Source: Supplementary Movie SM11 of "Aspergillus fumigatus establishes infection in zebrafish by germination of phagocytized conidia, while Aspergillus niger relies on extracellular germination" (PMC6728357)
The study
The authors inject conidia (spores) of Aspergillus fumigatus or A. niger into the hindbrain ventricle of zebrafish embryos and compare the course of infection, the response of innate immune cells, and the effect of losing the cell wall sugar galactofuranose.

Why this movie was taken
It shows the galactofuranose-deficient A. niger mutant ΔugmA in a living, anaesthetised embryo, as one of a set of parallel films of wild-type and mutant strains of both species. The embryo is a pu.1 morphant, which lacks macrophages and neutrophils, so the fungus can be followed without these cells. About 150 conidia were injected at about 28–30 h after fertilisation. Red is a fluorescent protein made by the fungus (the paper names both mCherry and dsRed); grey is bright field. Single panel, confocal time-lapse with a 20x objective. The printed clock (hours:minutes) runs from 04:00 to 20:00 after infection; 121 frames, so about 8 min apart if evenly spaced. No scale bar.

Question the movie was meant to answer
Do the injected mutant conidia change in form, number or position over this period, and if so when, where and how fast?

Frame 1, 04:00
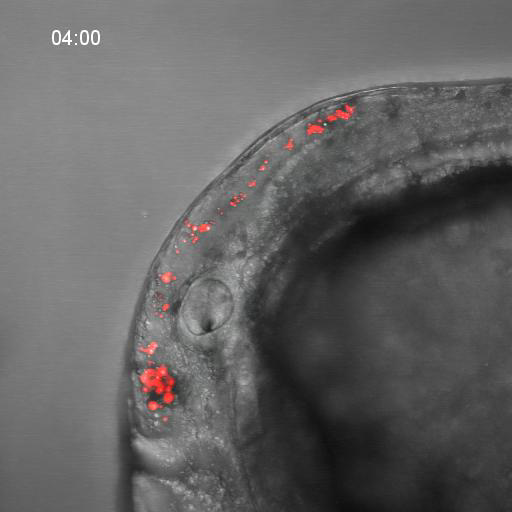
The system is a fungal pathogen inside the brain cavity of a living embryo that has been stripped of its phagocytes. A conidium is a dormant spore. With water, nutrients and warmth it normally swells evenly (isotropic growth), then picks one site, polarises and pushes out a germ tube that extends at its tip into a hypha. That requires building new wall. ΔugmA cannot make the galactofuranose that decorates wall polymers and glycoproteins, and in culture such mutants generally grow poorly. With the pu.1 morphant lacking macrophages and neutrophils, any delay or failure would mostly reflect the fungus and its surroundings rather than phagocytic killing.

At 4 h the conidia are alive enough to contain fluorescent protein, but show no germ tubes. They form a dense cluster of rounded bodies in what is probably the front of the hindbrain ventricle, plus smaller groups strung beneath the dorsal skin, past the thin-walled oval of the probable otic vesicle and toward the trunk. Injection and ventricular fluid probably spread them. The larger spheres in the cluster may be conidia already swelling, although clumping or defocus could enlarge them. Dark material among them is probably black A. niger spore pigment, perhaps marking spores with little reporter.

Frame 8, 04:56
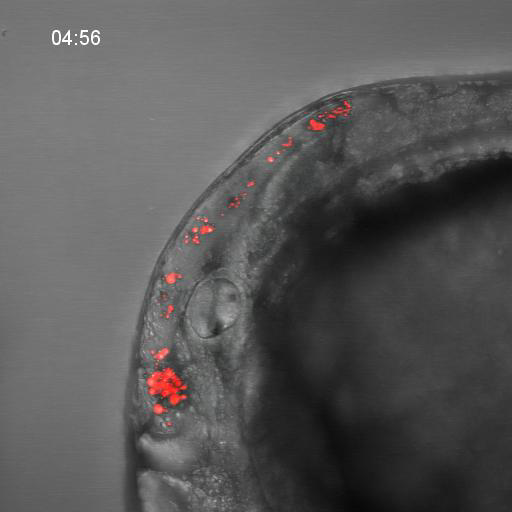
The mutant conidia remain ungerminated through this hour: every group keeps its rounded outline and its place in the chain beneath the dorsal skin, and no germ tube emerges. The slight common displacement of fungus, ear and skin is the embryo moving or growing, so the spores are being carried rather than spreading.

The main cluster does become more compact and more evenly filled with the fungal reporter, with several dark gaps between its rounded bodies closing gradually by about 04:40. Early isotropic swelling, or spores making more fluorescent protein as their metabolism restarts, could do this. However, the surrounding tissue also changes focus, and the scattered spores do not clearly enlarge, so I would not call it growth yet. The absence of tubes at about 5 h does not by itself show a mutant defect, since A. niger conidia often need longer to germinate even in culture.

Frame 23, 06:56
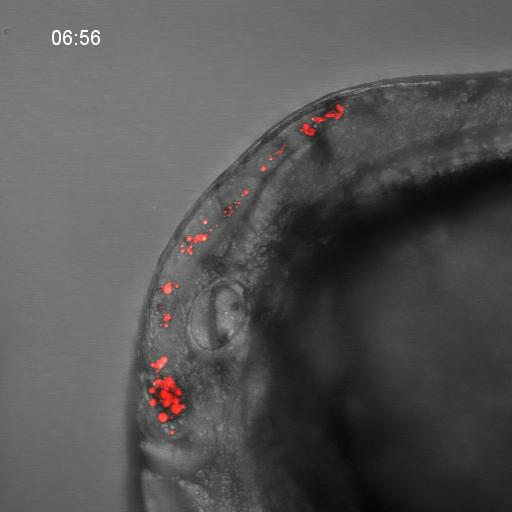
The ΔugmA conidia are still ungerminated at nearly 7 h. The separate spore groups beneath the dorsal skin keep their order and rounded outlines, and no germ tube lengthens from any of them. The groups move along with the ear and body outline, so the growing or shifting embryo is carrying them, and nothing indicates that the fungus is spreading.

The main hindbrain cluster gradually opens again into distinct spheres separated by dark gaps, without expanding overall. This weakens my earlier suggestion that its filling-in was early swelling: small changes in depth or packing explain a reversible change better than growth, which should not undo itself. The group nearest the trunk now looks more oblong, but its bodies probably lie end to end or are seen at a new angle, since no tip steadily advances.

Fluorescence persists in most groups, so large-scale loss of spores is not evident, even though retained reporter protein cannot prove viability. With phagocytes depleted, slow activation of the fungus itself remains a likely explanation, but a wild-type comparison is needed to blame galactofuranose loss.

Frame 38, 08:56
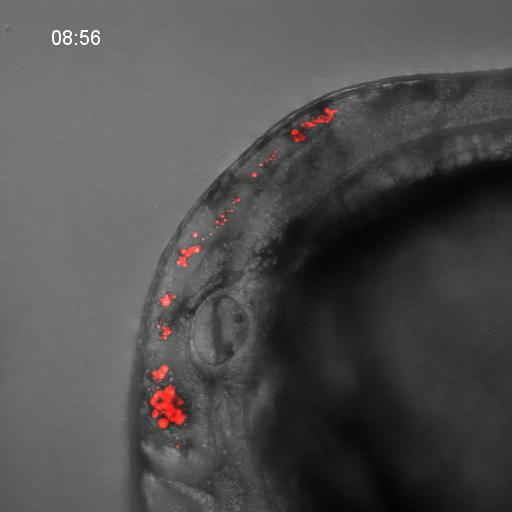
The mutant conidia still have no germ tubes at nearly 9 h, but some may be starting to swell. In the group just behind the ear, neighbouring spores look individually fuller and begin to close the gaps between them. Its fungal signal rises by about 30% over these two hours while its brightest spores get no brighter, as expected if cells take up water and enlarge evenly before choosing a growth site. The groups beside the ear and nearest the trunk change little or inconsistently, so closer packing or a shift in depth could still explain it, or spores may be waking at different times. The main cluster also looks fuller by 08:56, but it has filled and reopened before. The elongated trunk-side group stays about the same length, which argues against a hypha advancing at its tip.

The embryo, meanwhile, keeps developing. The ear and spore groups slide together along the head, as expected if growth or straightening of the body carries the fungus. Dark, irregular cells become conspicuous along the ear's trunk-side edge from about 07:36 and form a branching band by 08:32. They are probably the embryo's melanophores making pigment, spreading or coming into focus. They carry no fungal reporter, so I would not read them as hyphae.

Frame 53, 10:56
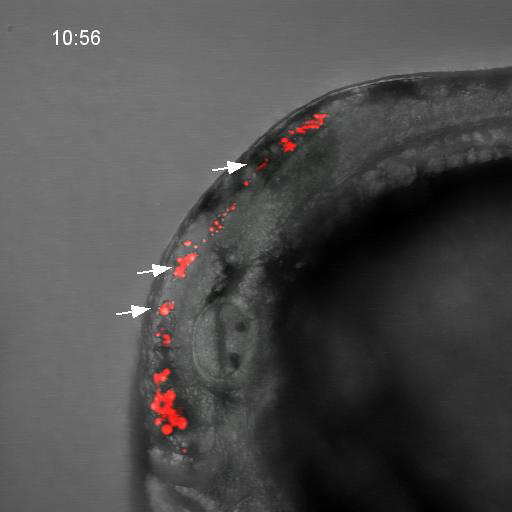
The mutant conidia are now probably swelling along the chain, without yet germinating. Between 08:56 and 10:56 the fungal signal rises together in the group just behind the ear (by about a third), the trunk-side groups (by a fifth to two fifths) and the group beside the ear (by about a quarter). Spores behind the ear broaden until their gaps close, and small neighbours of the big rounded body beside the ear enlarge. A depth change would have to favour several sites along the head at once, so isotropic growth, with more reporter being made as metabolism restarts, is the likelier cause. The rise is gradual, and packed spores cannot be sized one by one.

The authors' arrows, complete by 09:20, single out three places in the chain. At the one nearest the trunk, a faint row of dots gives way to a short continuous streak by 10:40. A germ tube could do this, but the streak is no longer than the original row, so spores swelling together or lining up in depth would look the same. No group extends a clear tube, and the main cluster remains a mass of spheres.

The embryo keeps developing: the ear lengthens and shows both otoliths more clearly, and dark patches, probably melanophores, deepen behind it and beneath the dorsal skin.

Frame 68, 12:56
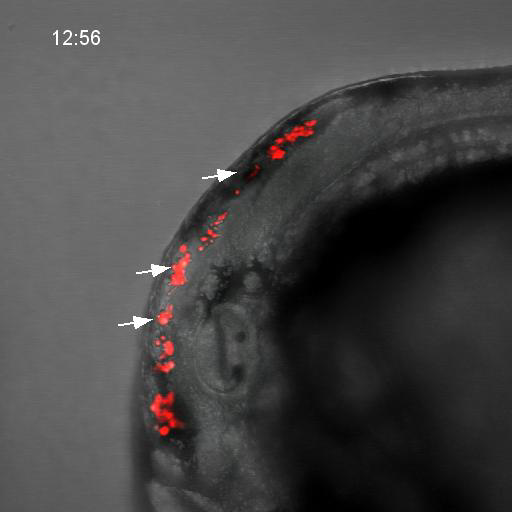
The mutant conidia now give their first credible signs of germinating, after enlarging further. Up to about 11:36 the groups remain clusters of rounded bodies that keep filling out. From about 11:52 the arrowed group just behind the ear puts out a faint thread from its headward end, which is distinct by 12:08 and longer by 12:56. Over the same hour the small spores trunkward of the ear turn from separate dots into pointed, angular bodies. Probably some spores have polarised and are delivering membrane and new wall to one site, which would mean losing galactofuranose slows this step, if it affects it at all, without abolishing it. The thread is short and dim, and the arrowed streak nearer the trunk stays faint with little clear extension. The groups keep their order, so any spread is local outgrowth rather than dispersal.

The main hindbrain cluster goes the other way. It loses about a third of its fluorescence between 10:56 and 12:56, blurring and fading first on the side facing the ear, while the tissue around it darkens. Deepening host pigment over the site or a change in depth probably hides the spores; nothing here shows them dying. This fading starts before the chain sprouts, so whether the crowded spores germinate is becoming impossible to judge.

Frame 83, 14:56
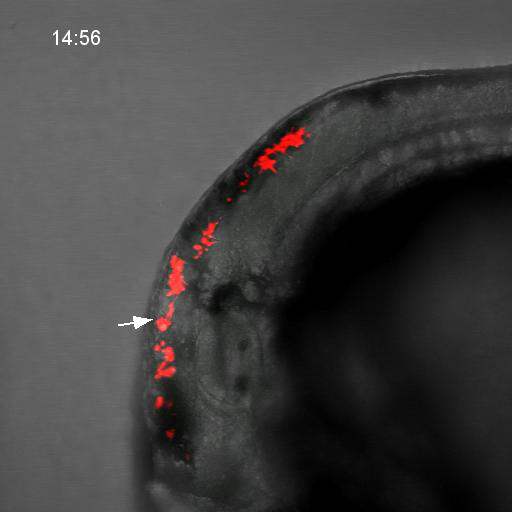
The ΔugmA conidia are now convincingly germinating at several sites along the dorsal chain, in keeping with the first signs near 12:00. The thread from the group behind the ear keeps growing headward until about 13:28. From about 13:20 the arrowed group beside the ear sends a process the other way, and by 14:00 the two outgrowths almost meet, so both groups have sprouted. In the large trunk-side group, rounded lobes give way from about 14:00-14:16 to pointed projections that persist and sharpen by 14:56, and its fungal signal grows by about half. The small spores trunkward of the ear merge and lengthen short spikes. Polarised secretion of membrane and wall at the tips probably drives these outgrowths, so galactofuranose is not essential for germination. Two hours yields only short tubes: the thread behind the ear is about a sixth of the ear's length. The groups keep their order.

The main cluster continues to fade, losing almost nine tenths of its remaining signal, until a few dim spots are left in increasingly dark surroundings. Loss in step with local darkening makes screening by pigment likely. The ear's outline also softens, so a depth change probably contributes; spore death cannot be excluded.

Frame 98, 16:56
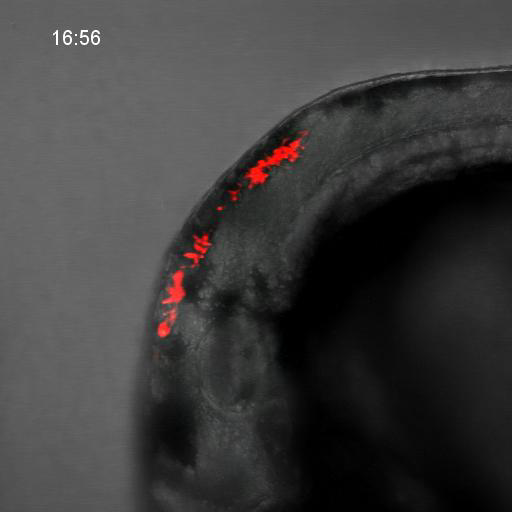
The mutant germlings keep growing in a polarised way, but only slowly and locally. The small group trunkward of the ear resolves from joined spores with short spikes into several separate, stubby rods, and by about 16:40 a fine process runs from it toward the group behind the ear. The large trunk-side group stays ragged and ends in a fine thread pointing trunkward. Just behind the ear, the formerly block-like group develops angular side projections by about 16:00. The arrowed germling keeps its round body, while its process becomes thin, broken strands toward that group, perhaps a tube partly leaving focus or more than one tube. Tip growth probably continues, yet after nearly five hours of outgrowth no long, branching hypha crosses the tissue. Poor wall building without galactofuranose could restrict extension, as could limited nutrients; this movie cannot separate them.

The last headward spores vanish by about 15:20, and those beside the ear lose most of their signal within the same few frames, partly reappear at 16:16-16:32, then dim again. A step that sudden, followed by a partial return, favours changing depth over killing, although pigment deepening over the headward site may also screen fluorescence. The remaining groups keep their order as the embryo shifts.

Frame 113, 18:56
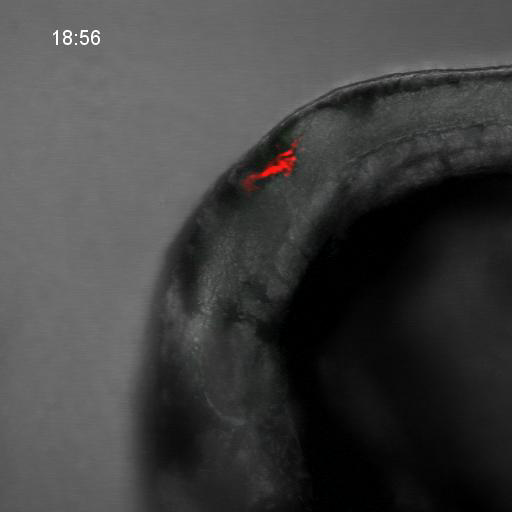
The mutant germlings are probably leaving the imaged depth one group after another rather than being cleared. Fungal fluorescence fades from head to trunk. The groups beside and just behind the ear drop to about a quarter of their signal in a single step between 16:56 and 17:04, with their edges blurring, and are gone by about 17:28. The stubby rods trunkward of them are also almost gone by then, and the headward end of the large trunk-side group dims by 18:56. Killing or digestion would hardly blank two separate groups within eight minutes, whereas a small tilt, roll or settling of the embryo could. The order continues the one begun by the headward cluster, while the ear's outline softens. Pigment screening fits less well beside the ear, where pale tissue replaces the germlings. Death or loss of reporter remains possible for individual spores.

The remaining group changes from ragged lobes into thin, roughly parallel strands from about 18:16, probably germ tubes or short hyphae seen in a thinner slice. Its total signal falls by almost half meanwhile and its trunkward tip does not clearly advance, so the strands show polarised form without measurable extension, and growth in the vanished groups can no longer be judged.

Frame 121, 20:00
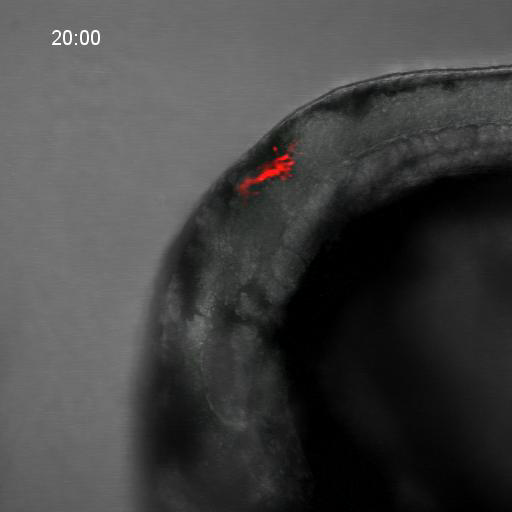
The last visible mutant group survives to 20 h as a compact tuft of short filaments, with no measurable tip advance in the final hour. Its headward end, which I thought was following the other groups out of view, brightens again from about 19:36 and shows small side spurs, so that dimming was not progressive loss. Meanwhile the trunkward thread breaks into faint dots, and a dot on the skin side gradually sharpens. Opposite changes at the two ends fit a slight tilt through the tuft better than growth or death, although the dot could be a tube tip entering focus.

The ear's wall becomes clearer again, yet the germlings once beside it do not return. They may lie at another depth, but this makes their death or loss of reporter harder to dismiss. Overall, the spores probably swelled but stayed rounded until about 12 h, then made short tubes locally without dispersing. In the parallel wild-type film, long hyphae have grown out through the skin by this time, so the mutant's short tuft fits poor extension. One embryo of each strain, and a tuft seen in only part of its depth, keep that comparison provisional.

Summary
Germination of a mould spore requires it to leave dormancy, swell, polarise and build wall at a growing tip. Here ΔugmA conidia, which lack galactofuranose, did this in embryos depleted of phagocytes, so their pace mainly reflected the fungus and host environment. From 04:00 to about 11:36 they stayed rounded, in a dense hindbrain cluster and a chain beneath the dorsal skin. Early filling of the cluster reversed, but from about 08:00 to 11:00 the chain groups enlarged, several of them together, probably by isotropic swelling. The first thread appeared at 11:52-12:08 and pointed bodies by 12:56; persistent projections made germination convincing at several sites by 14:00-14:56. By 16:56 the germlings included stubby rods and ragged tufts, but no long branching hyphae. Fungal fluorescence was lost roughly from head to trunk: the cluster faded gradually from about 11:00 to 15:20 as its surroundings darkened, and the groups by the ear mostly dropped in abrupt steps, leaving one tuft of short filaments at 20:00. Meanwhile the embryo kept developing: its ear lengthened, dark pigment probably accumulated, and its shape and position shifted, carrying the fungus along.

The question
The movie answers partly. Form changes: spores probably swell from about 08:00, begin sprouting at about 12:00 along the chain and are clearly polarised by 14:00-16:56. Growth is slow and local, but without a scale bar or tips traceable for long it gives no reliable rate. Number cannot be counted, because spores clump and whole groups disappear. Pigment screening and changing depth probably explain much of this; death or loss of reporter remains possible. Position changes mainly with the embryo; the groups keep their order and show no dispersal. In the parallel wild-type film, swelling is followed by short tubes at about 10:24-10:56, only about one to one and a half hours earlier. Wild-type hyphae then extend far, project beyond the skin from about 15:00-16:00 and form a dense network by 20:00. The contrast is therefore much larger in extension and invasion than in the onset of germination. It rests on one embryo per strain, and the mutant's later view is partly lost.

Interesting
1. The chain germinated visibly, while the dense hindbrain cluster produced no clear tubes. Its fluorescence began fading at about 11:00, before any group sprouted, so tubes there could simply be hidden. Crowding is another possibility: dense conidia of other Aspergillus species germinate poorly (PMC4034645), and ungerminated spores persist in the cores of large A. niger microcolonies (PMC9973262). Confidence is low. Graded doses imaged through full depth would test this.

2. Mutant germlings remained in a narrow band beneath the dorsal skin, whereas wild-type hyphae crossed it. Weak or misdirected wall building may limit extension and invasion; in culture, A. niger ΔugmA grows poorly, with irregular hyphae and shortened compartments (PMC4630932). Confinement is moderately certain in this plane; its cause is a guess. Three-dimensional imaging with labelled tissue boundaries and a complemented strain would test it.

3. Dark material deepened along the fungal chain and where the headward cluster vanished, the cluster's signal falling as the site darkened. Similar dark patches form near the fungus in the wild-type film, so they are not peculiar to the mutant. Host melanophores probably mature there normally and hide fluorescence; recruitment by the fungus is speculative. I am moderately sure of the darkening, unsure of its source. Pigment-deficient embryos, uninjected controls and a melanophore reporter would test it.

